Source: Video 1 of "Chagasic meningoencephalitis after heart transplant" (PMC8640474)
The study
The authors report one patient, a 46-year-old man with a heart transplant and a history of chronic Chagas cardiomyopathy (heart disease caused by the parasite Trypanosoma cruzi), who came to hospital with a 7-day history of neurological symptoms. The work-up included brain MRI, a blood test for parasites (Strout method) and examination of the cerebrospinal fluid.

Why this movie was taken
It records direct microscopy of the patient's fresh cerebrospinal fluid. There is one panel. No stain, fluorescent marker or genetic label is mentioned; the image is transmitted light, with a grey-green background and small dark objects. The bright straight lines and dark streaks are not identified by the paper or by any label. Magnification, scale, frame interval and real duration are not given, and no clock is visible in the first and last frames. Whether the slide or camera was moved during filming is not stated, so shifts of the whole field should be told apart from movement of single objects.

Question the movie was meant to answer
Are there cells or organisms in the fresh cerebrospinal fluid, what do they look like, and does any of them move by itself?

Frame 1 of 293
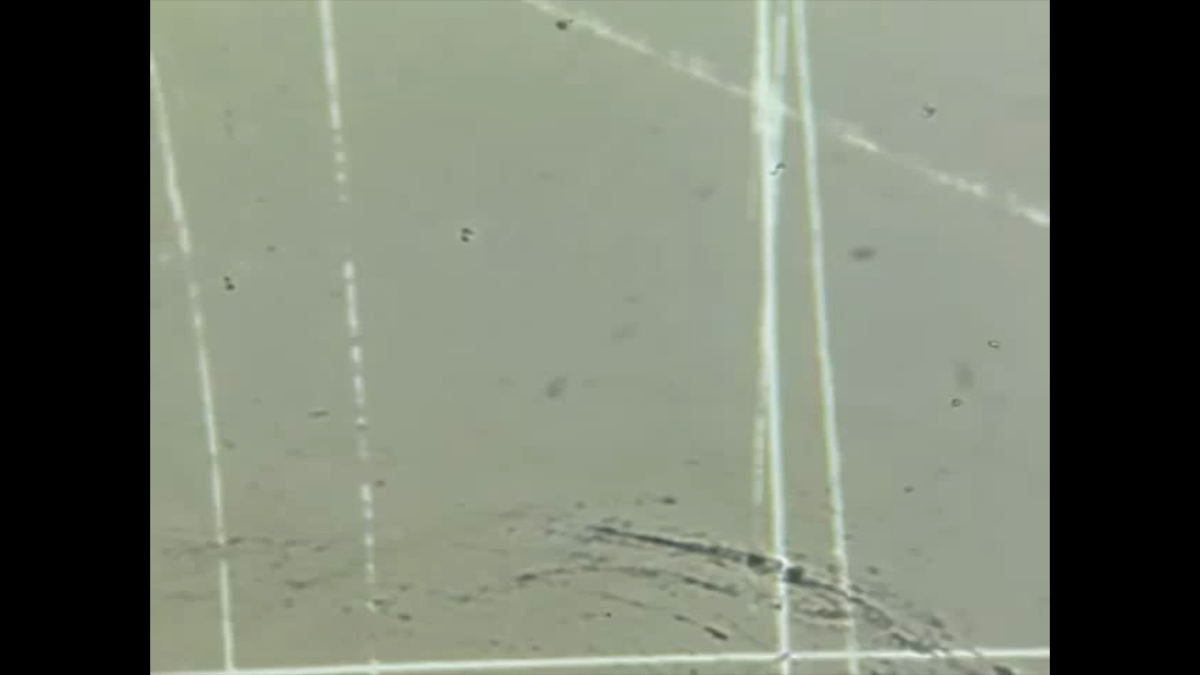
Cerebrospinal fluid normally bathes the brain as a clear, almost cell-free liquid, kept apart from blood by the choroid plexus and vascular barriers, so cells or organisms in it suggest inflammation, bleeding or infection. This patient carries a particular risk: in chronic Chagas disease, *Trypanosoma cruzi* persists in tissues as dividing intracellular amastigotes, held in check largely by T cells and antibody. The drugs that protect a heart graft weaken that control, and in other transplant recipients the parasite is known to reactivate, sometimes in the brain. Infected cells then burst and release trypomastigotes, slender forms that swim by beating a flagellum attached along an undulating membrane. Fresh, unstained fluid keeps such cells alive, so the test is self-propulsion.

At this moment the fluid holds sparse, separate bodies. Some are small and rounded with bright centres, and could be blood cells; a few are paired or comma-like, and one lying over a bright line is bent into a slim S, a shape compatible with a trypomastigote but not proof of one. Blurred bodies probably lie at other depths. The straight lines are probably a counting-chamber grid or scratches, and the dark streaks probably debris. A single frame cannot show whether anything swims.

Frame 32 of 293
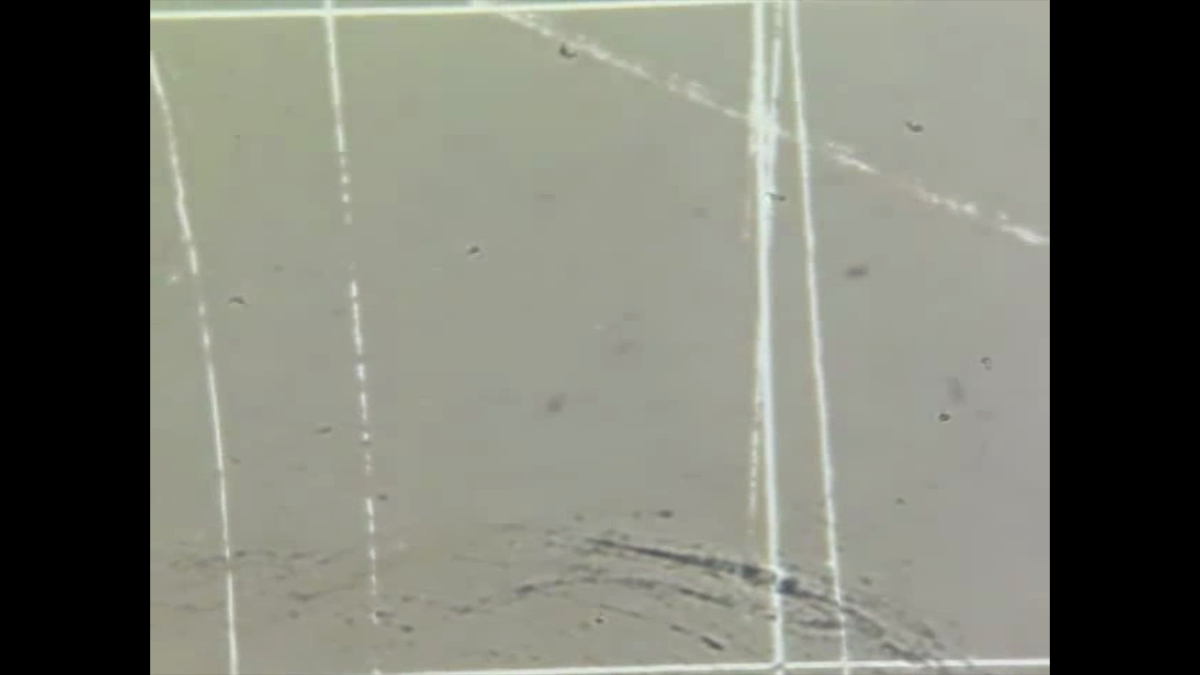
Several bodies in the cerebrospinal fluid are changing posture by themselves, the first sign here of living, motile cells. The S-shaped one over the bright line shrinks to a dot, then lies as a short bar; a paired-looking one lengthens, rounds up and lengthens again; another near the edge of the field goes from a pair to a dot to an arch. The upper right-hand one changes most: it straightens into a slim form, gathers into a dark spot with a thinner trailing part about one body length to one side, then arches and comes partway back. Each changes on its own schedule while debris and blurred bodies keep their shapes, so the small shift and rescaling of the whole field cannot explain it.

Little net travel remains once that shift is allowed for: they wriggle or roll nearly in place. This fits trypomastigotes, whose flagellum, driven by dynein motors and attached along the cell, bends the whole body with each beat. Passive tumbling of rigid curved bodies remains possible. The "paired" outlines now look like passing postures of single bodies, and some rounded ones I called possible blood cells may be the same.

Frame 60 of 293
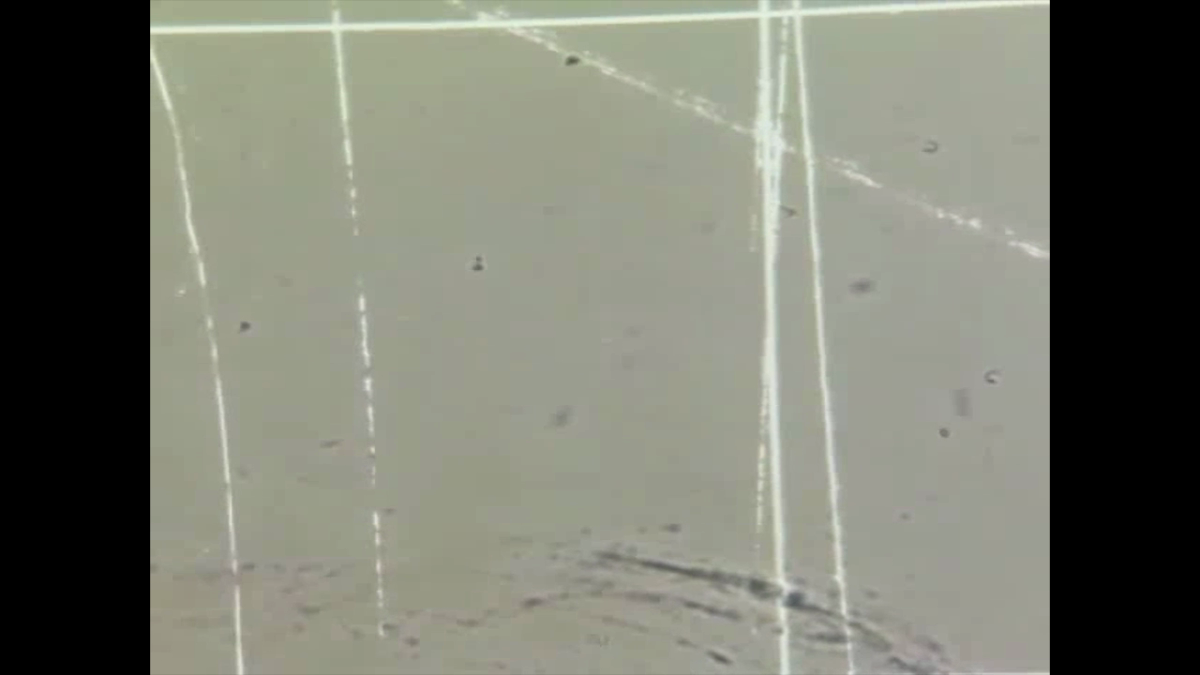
The motile bodies in the cerebrospinal fluid keep bending and turning, still without swimming away. The central slanted body shortens to a dot, then shows two dark spots one above the other. The arched one nearest the grid's left edge lengthens, then becomes compact. Two on the right pass through darker, tighter postures and open into Cs facing opposite ways. C and S forms are familiar for *T. cruzi* trypomastigotes, so the repeated curvature strengthens that reading without proving the species.

After the drift shared with the grid and debris is removed, each moves about one body length at most, in differing directions, which argues against a single current carrying them. In related trypanosomes, flagellar waves can reverse direction and turn the cell instead of driving it forward; that, or a hold on the glass, may explain the wriggling in place. Dots may be bodies seen end-on. One right-hand body is compact at both ends of the interval and could still be a blood cell.

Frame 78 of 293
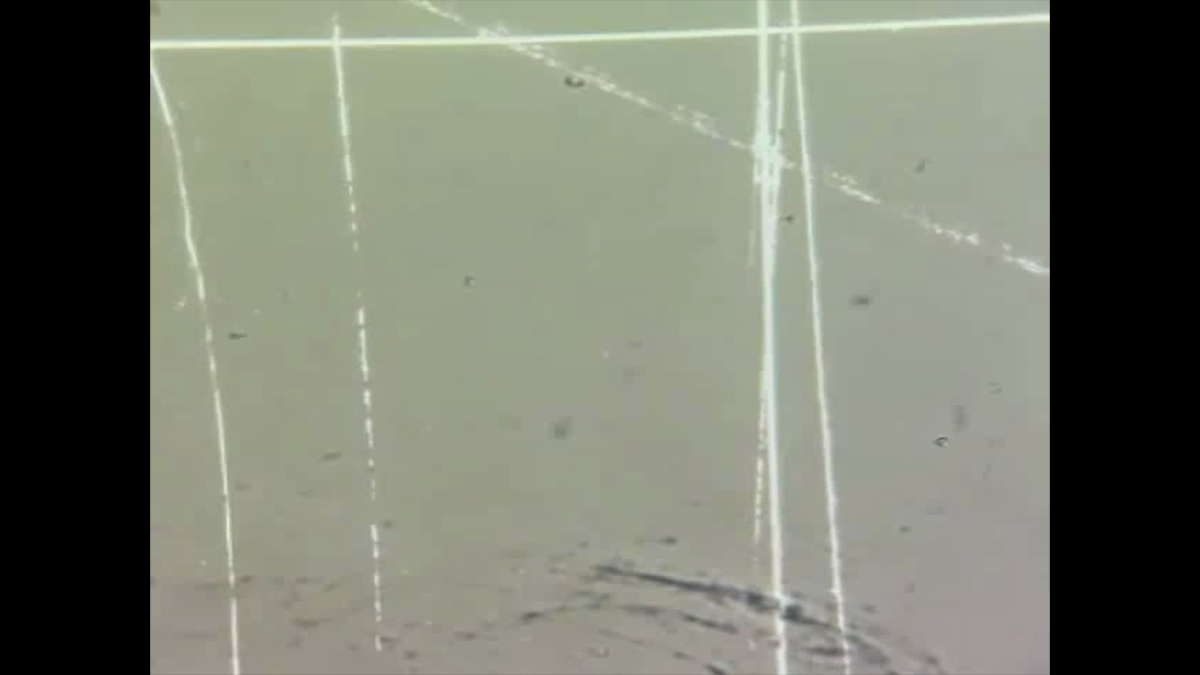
The motile bodies in the cerebrospinal fluid keep flexing and turning, and at least one now seems to change depth. The upper right-hand C straightens into a flat bar, then swings round to a steep slant. The central body passes from two spots to one, lengthens into a bar, then ends as a small faint hook. The one nearest the left edge stretches from compact to elongated.

The compact right-hand body I kept as a possible blood cell also lengthens and opens into a C with a bright centre, so that reading weakens. Its neighbour goes from C to dark dot to a pale trace. The central and upper right-hand bodies lose about half their contrast at nearly the same moment, but the C beside it, the body over the vertical line and the debris do not, so tilting or a change of depth of single cells explains the fading better than a refocus.

Once the drift shared with grid and debris is removed, travel is only about half a body length. Bending with turning fits a flagellum whose beat deforms the whole cell, as in trypomastigotes, although no flagellum is resolved and rolling of curved bodies could explain part of it.

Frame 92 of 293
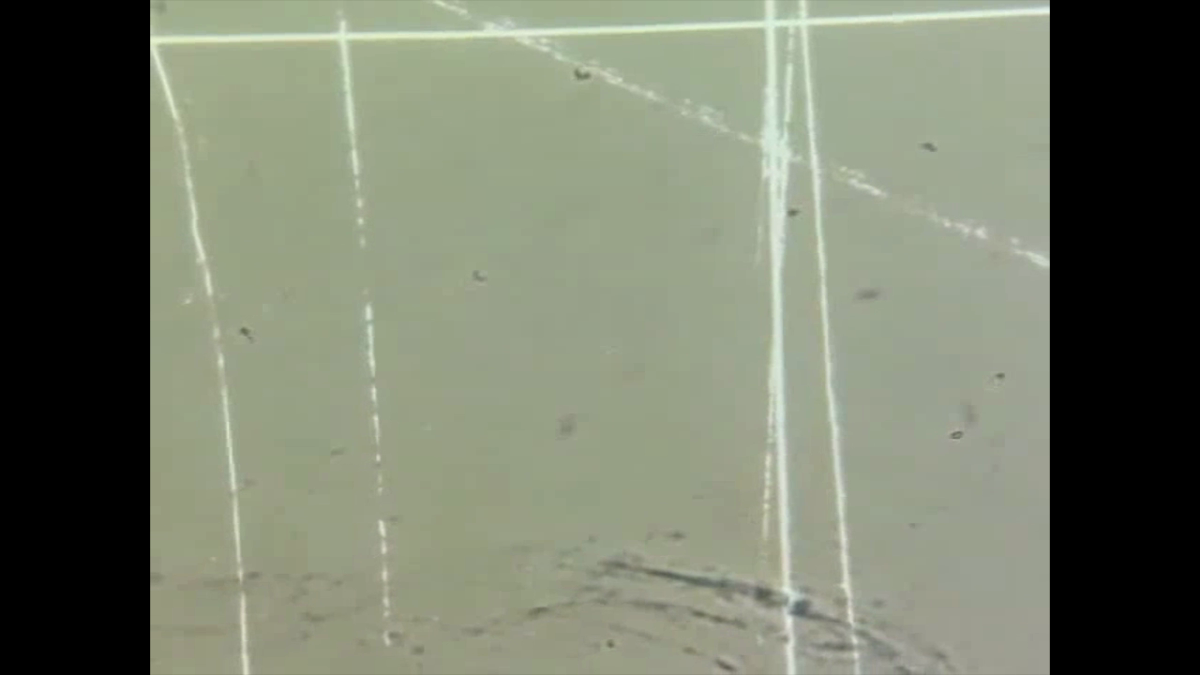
The body that had faded to a pale trace is back in the cerebrospinal fluid as a sharp, dark spot. It darkens abruptly about midway through the interval, while blurred bodies nearby stay blurred, so it probably tilted or swam back into the focal plane rather than being refocused by the microscope. This supports the earlier reading and shows that the cell had not left or burst.

Its C-shaped neighbour holds its curve, then closes into a ring with a bright centre, either by bending end to end or by turning. A single still could mistake that ring for a blood cell. The upper right-hand body regains its contrast, swings from a steep slant to nearly flat and shifts about two-thirds of a body length beyond the shared drift. The one nearest the left edge turns from a level bar to a short slant, while the central hook stays pale and changes little.

Such uncoordinated turning suits flagellum-driven trypomastigotes, probably *T. cruzi* in this patient, but no flagellum is resolved and some passive rolling remains possible.

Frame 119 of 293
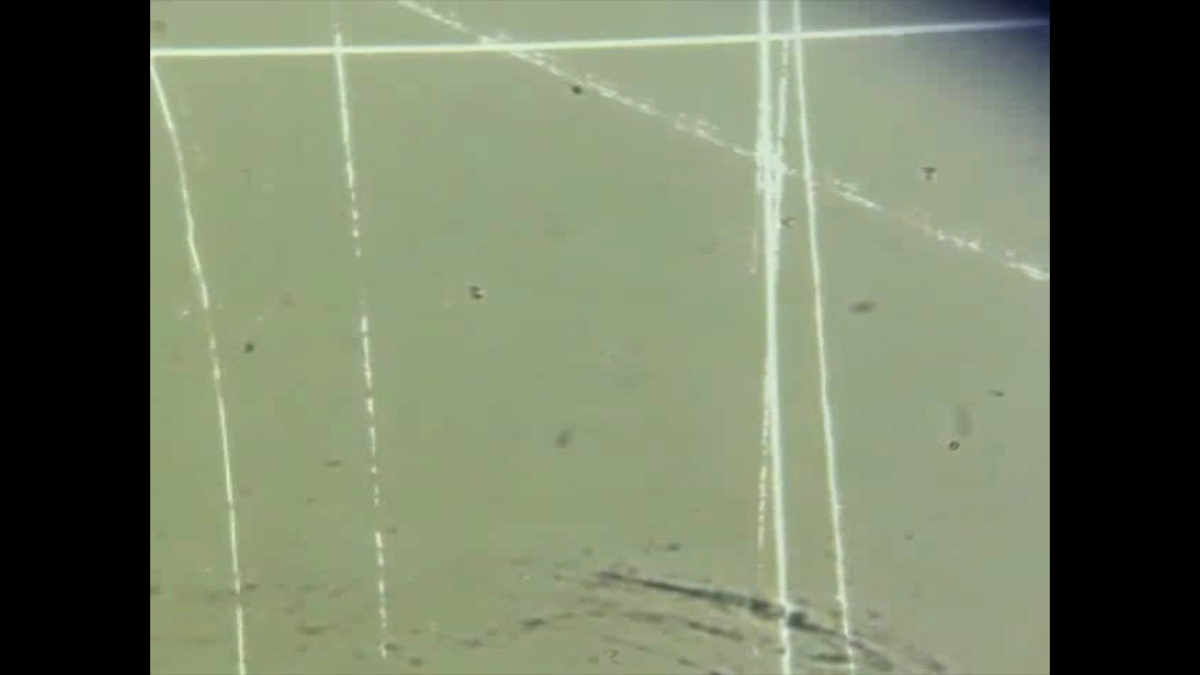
The motile bodies in the cerebrospinal fluid still flex and turn almost on the spot. The upper right-hand one runs through the most postures: it hooks, straightens into a thin slant, curls into a small U, then shows two stacked spots and finally a T-like outline. Its lower neighbour, the one that had faded and returned, goes from an arch to a bar to a dark spot, briefly becomes two spots, then lies flat.

That return to a single bar argues against the paired spots being two cells or a division; they are probably parts of one curved body crossing the focal plane. The ring-shaped body opens to an elongated slant and closes again, so its ring is a reversible posture, unlike a stable round blood cell. Another body, lying among the debris streaks, opens from a dark spot into an arch and then a small S while the streaks around it stay fixed, so it is probably a motile cell too.

Such reversible bending strengthens the case for trypomastigotes, which in *T. cruzi* swim but do not divide, although no flagellum is resolved. Once shared drift is removed, the upper body moves about two-thirds of a body length and the others about half or less. The blurred bodies keep their shapes, and the bending precedes the corner shadow, so that optical change does not explain it.

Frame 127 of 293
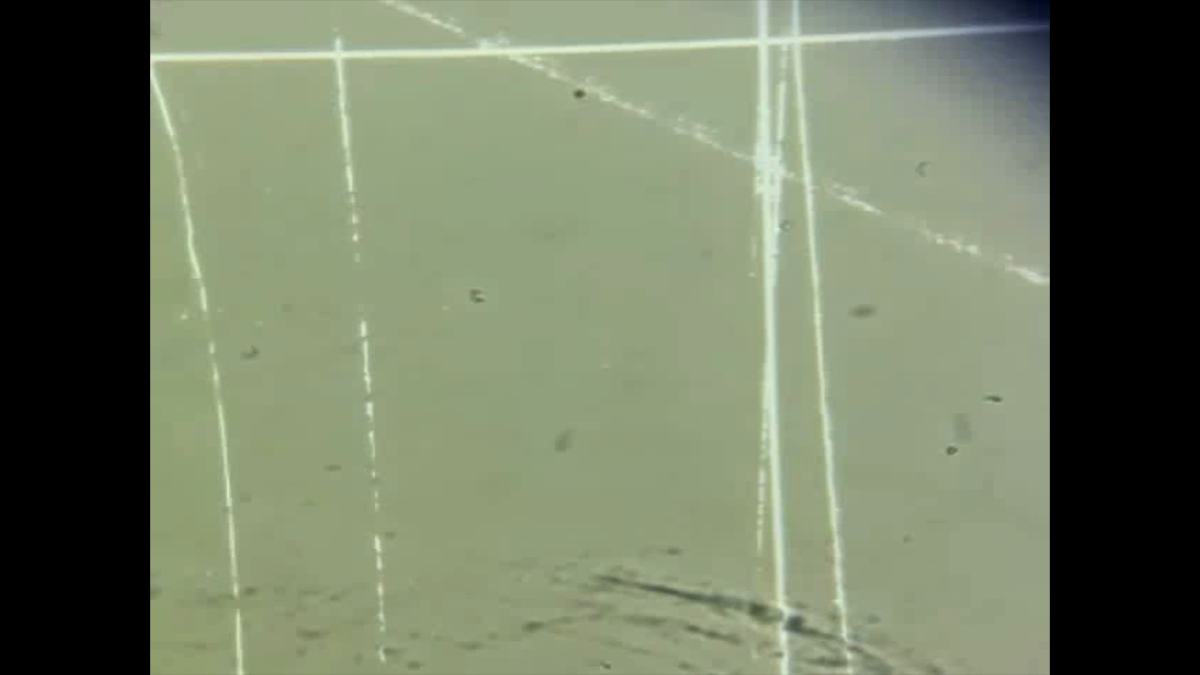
The upper right-hand body in the cerebrospinal fluid gives the clearest sign yet of a bend changing along a single cell. Its T-like outline narrows to a compact slant, opens into a thin S, then quickly becomes a C. An S has two opposite curves and a C only one, so a rigid flat crescent rolling over could not produce both. A bending wave running along the body could, as when a trypomastigote's attached flagellum beats, but a stiff corkscrew-shaped cell turning on its axis could look similar.

The others act on their own schedules: the one nearest the left edge extends from a dot into a short arch, the central one goes from two spots to a C-like hook, and the bright centre of the ring narrows without quite closing. The flat lower neighbour only darkens, probably by a slight tilt or change of depth.

Beyond the shared drift, the upper body moves about half a body length and the others hardly at all, so wriggling still yields little progress.

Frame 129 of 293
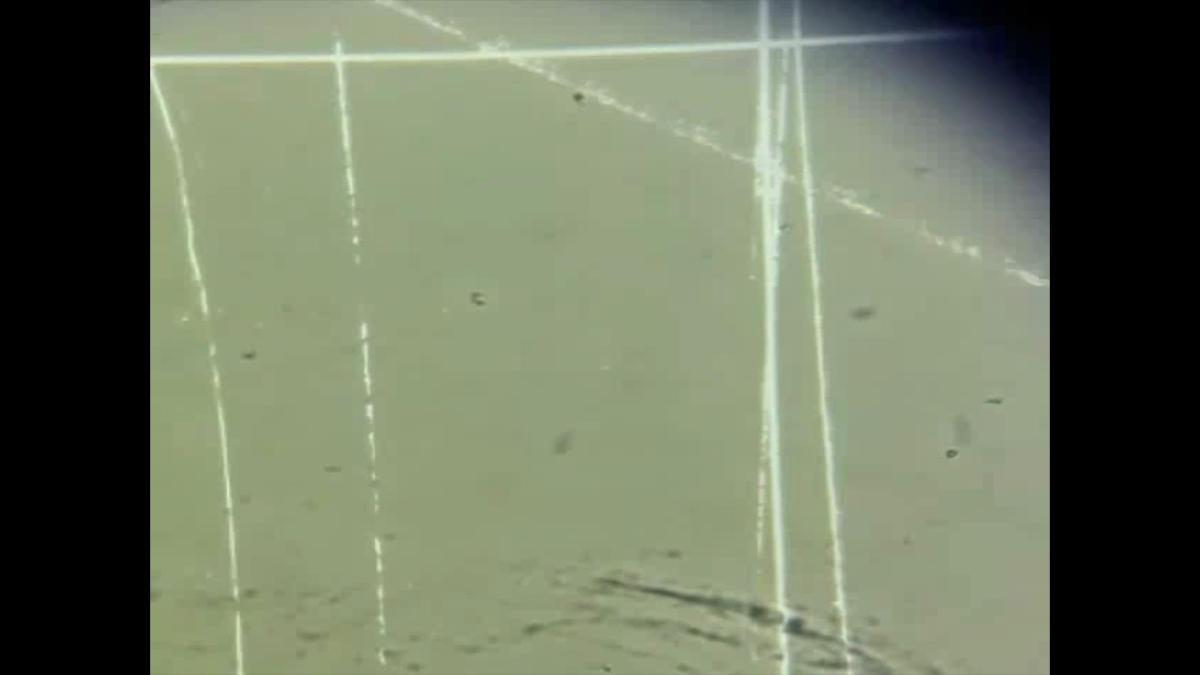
Two of the motile bodies in the cerebrospinal fluid change posture within only two frames, so bending or turning is fast compared with their travel. The upper right-hand body goes from a C to a faint, nearly flat bar, and the one nearest the left edge gathers from a short arch into a compact bar. The central C and the ring at lower right hardly change beyond a slightly brighter centre in the ring, and its flat neighbour thins slightly. The blurred bodies keep their shapes and only follow the small shared drift.

If the movie plays near real time, which is not stated, such quick turns would be hard to get from thermal tumbling, because bodies of trypomastigote length rotate slowly by Brownian motion. A beating flagellum would explain them better. The upper body's fading is less informative, since the corner shadow is spreading toward it, although shading alone would not flatten a C.

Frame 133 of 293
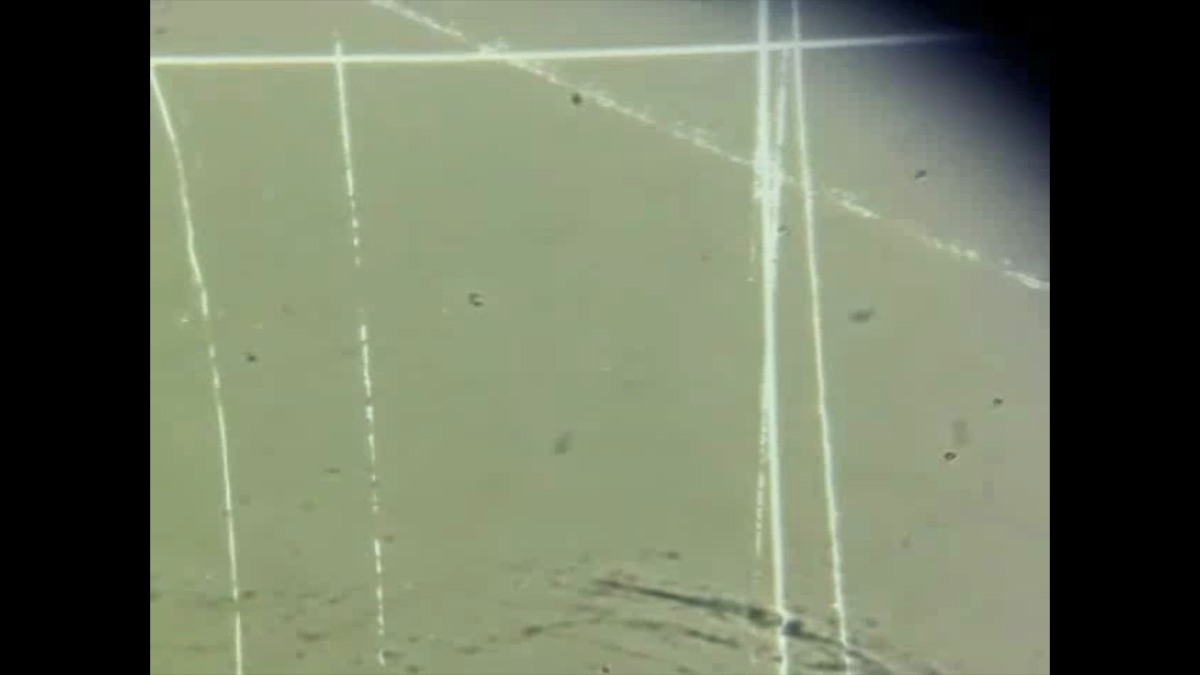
The upper right-hand body in the cerebrospinal fluid regains its contrast almost at once, so it was probably tilted or slightly out of focus rather than lost in the corner shadow. Within two frames its faint, nearly flat outline becomes a dark slant, which then tightens, although the shadow has not retreated and the blurred bodies nearby stay blurred. That weakens my earlier suggestion that shading explained the fading.

Its lower neighbour does the reverse, shortening from a flat bar to a spot with a thin tail and then to a compact spot close to the bar's right end. The cell has probably swung one end out of the focal plane or curled toward the other; a rigid body pivoting could look the same. The one nearest the left edge also becomes more compact, while the central C and the ring hardly change.

Opposite changes in neighbouring bodies again suggest that each cell drives its own turns, as flagellated trypomastigotes would. Travel beyond the shared drift is negligible.

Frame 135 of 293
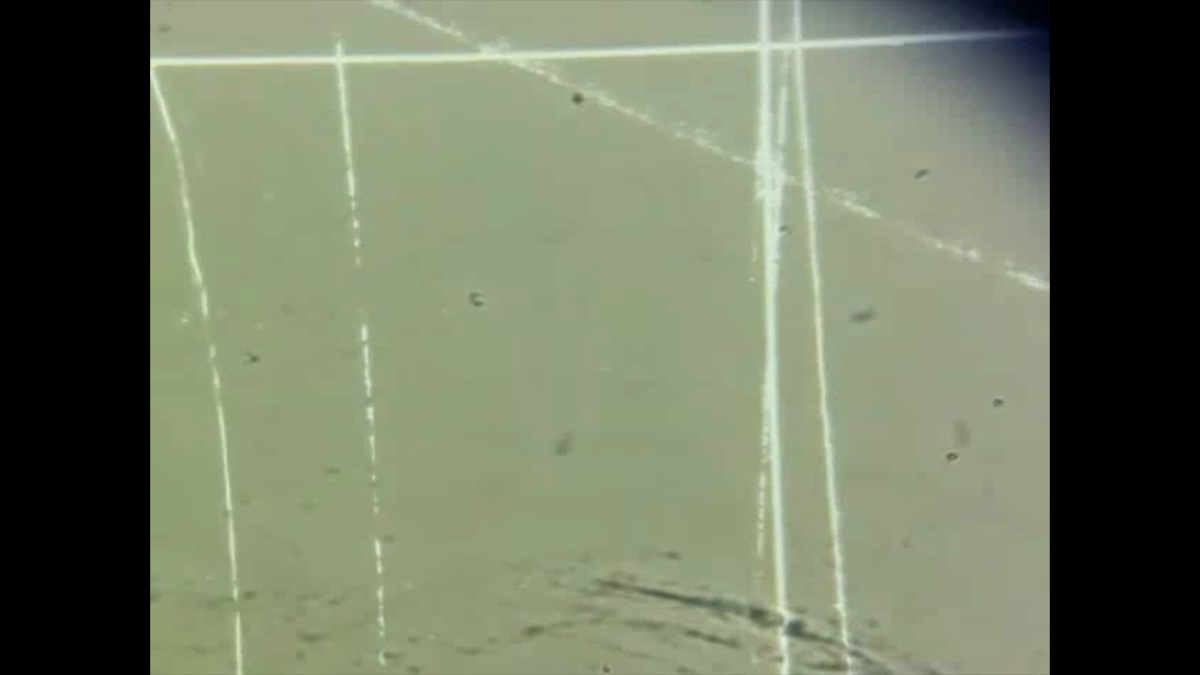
The motile bodies in the cerebrospinal fluid change only slightly over these two frames, and the clearest change is again in the upper right-hand one. Its tight, dark slant relaxes into a longer, shallow arch with a bright underside, as if the cell were uncurling or rolling to show its curve side-on. The body nearest the left edge also opens from a compact spot into a small bent shape.

Its lower right neighbour stays compact instead of swinging back to a bar, so the shortening seen just before was not a one-frame flicker; the cell probably remains curled or tilted nearly end-on. The central C and the ring hold their postures.

Such uneven activity, with some cells turning while others pause, fits independently beating trypomastigotes, though changes this small could also be passive rolling. None travels measurably beyond the slight drift shared with the grid and the blurred bodies.

